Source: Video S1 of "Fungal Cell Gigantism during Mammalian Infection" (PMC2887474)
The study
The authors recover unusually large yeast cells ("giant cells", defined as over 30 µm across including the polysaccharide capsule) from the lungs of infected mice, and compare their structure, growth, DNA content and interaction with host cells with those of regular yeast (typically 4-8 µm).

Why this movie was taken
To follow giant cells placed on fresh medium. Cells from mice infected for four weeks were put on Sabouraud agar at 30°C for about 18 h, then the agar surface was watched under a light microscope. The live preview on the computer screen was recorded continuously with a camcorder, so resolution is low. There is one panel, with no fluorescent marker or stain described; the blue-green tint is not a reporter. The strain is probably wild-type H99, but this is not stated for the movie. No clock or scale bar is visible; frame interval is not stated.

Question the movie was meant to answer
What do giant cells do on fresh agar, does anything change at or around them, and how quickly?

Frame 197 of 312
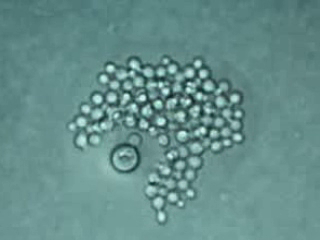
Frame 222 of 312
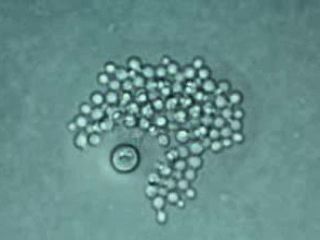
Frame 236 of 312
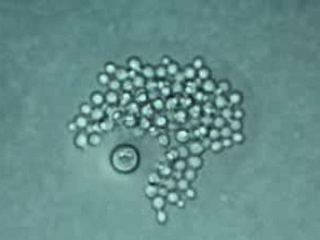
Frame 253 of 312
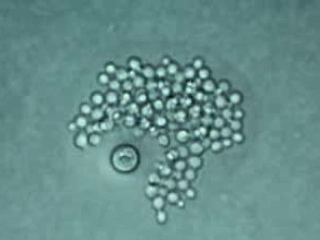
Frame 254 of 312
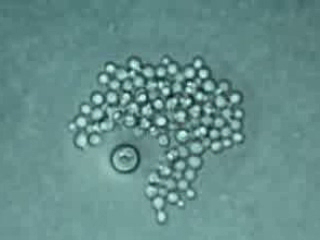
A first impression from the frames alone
A regular-sized cell parts from the giant within about three frames after more than 200 frames of near-stillness. Seen: the pale round cell touches the giant's rim through frame 214. By 222 its outline is gone from the rim and only a smear remains, and from about 224 a pale body of similar size sits farther out, where it stays to the end. Known: budding-yeast daughters are held by septum wall until enzymes digest the last link, and wall growth is far too slow to produce a jump. Inference: a last wall or capsule link failed under load and freed a finished daughter. Other recordings from the study reportedly show similar departures, which makes a chance stuck neighbour less likely. Bud emergence was not seen, so parentage is unproven.

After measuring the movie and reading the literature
Buds edge outward before giant cells eject them
In four of four recorded releases, from three fields of view, a small yeast cell on a giant Cryptococcus cell edged outward before leaving, abruptly in three and gradually in one; the source paper already reports the ejection, but I did not find the preceding creep in the passages I read.

What causes the release was not tested: there is no wall stain, mutant, capsule-free strain or drying control, and no bud is seen emerging.

The observation is right. In S1 a small cell sits on a giant's rim for 221 frames, then leaves in one frame step and comes to rest about 8 pixels farther out. The far colony is still while the nearest colony cell is pushed away, so this is neither a jolt nor a splice.

The source paper already reports it. Figure 5A is this event. The text gives a transit under 0.08 seconds and proposes a motive force.

'Near-stillness' is less accurate. The attached cell creeps outward before leaving in 4 of 4 releases, from three fields: by about 0.2 pixel in S1 before a steeper last step, 0.65 in S2, 0.65 in S3 and about 2 in S4. Colony controls in S1 stay within about 0.1 pixel. One small cell that remained attached through S4 moved at most 0.2 pixel. It is apparently the cell later released in S3, because S3 and S4 show the same giants, and by S3 it lies 1-2 pixels farther out with little sign of growth. That is a single unreleased control.

Several measurements count against a simple snap. Departure is abrupt in 3 of 4 events but takes tens of frames in S4. The giant recoils clearly only in S1; S2 is ambiguous, S3 barely moves, S4 not at all. Even in S1, two unrelated steps reach 0.18-0.21 pixel against 0.26 at release. The S1 acceleration rests mostly on its last frame, and the creep in S3 slows before a small final rise. My first S2-S4 tracking used misplaced masks and is withdrawn in favour of checks.

A tether giving way under outward load fits best. Whether it is septal wall, as the first reader proposed, or capsule is open. Scanning images in Figure 2C and E show small cells bridged to the giant by drawn-out capsule fibres, and D-F show holes, so a capsule tether or tunnel is at least as plausible. Capillary pull on drying agar is not excluded.

The nearest opened papers are the source; a Cryptococcus budding study on one specialised wall site; and fast mechanical separation in bacteria. What may be new is only the creep, in four events of compressed sub-pixel video. It needs uncompressed high-speed imaging with many unreleased controls. Interest is modest.

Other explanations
Septal wall as the last link (the first reader's version): possible, about 35%; no septum visible and no test. Capsule fibres as the last link: about 40%; Fig 2C/E fit, but fixed cells cannot show timing.
Preformed tunnel (source paper's suggestion): about 40% as a contributor. It explains low resistance, but alone supplies no push; holes are seen in Fig 2D-F.
Capillary or drying snap on agar: about 15%, not excluded; it could give slow creep then a jump.
Chance stuck neighbour: about 8%. Same geometry in 4 of 4 events argues against, parentage unseen.
Stage jolt, splice or codec as cause: under 2% for S1, since far cells are still while near ones and giant move oppositely. Codec may affect the size of the last sub-pixel steps.
Focus change only: about 3%; neighbours are displaced in plane. It may contribute to apparent creep in S1.

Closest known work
PMC2887474 (opened): same movie and event, described as rapid, forceful bud ejection. Left as possibly new: outward creep before release (4 of 4 events) and one clear recoil.
PMC7957021 (opened, selected passages): repeated budding from one specialised mother-wall site with capsule reorganisation; passages read show no abrupt ejection.
PMC4999543 (opened, selected passages): millisecond daughter separation by mechanical fracture in bacteria, with hinged daughters; similar principle, different organisms, no hinge seen here.
PMC2887476 and PMC9426920 (search results only, not opened): giant/titan cells.

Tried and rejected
General recoil: rejected. S1 about -0.3 px; S2 -0.3 px at the jump but with -0.27 sideways change and one colony control shifting -0.26 in the same step; S3 -0.05 to -0.09; S4 none.
Global jolt: rejected for S1. Duplicate frames: none identical in S1, but changes come in bursts about every three frames; S2 holds positions for two to three frames.
Blending of pre and post frames as the cause of S1 creep: little support in 218-220 (similarity 1% or less), possible small part in 221 (6%).
Bud growth: S1 radius flat at 6.5-6.8 px; S3 flat at 8.8 px.
Early S1 creep (frames 1-100): not relied on, one nearby cell showed a similar change.
Small-cell positions after release in S2-S4 are unreliable (falling correlation). S2-S4 numbers from checks withdrawn for misplaced masks.
Searches returned no later report of ejection mechanics in giant cells among titles and openings; other search words were not tried.

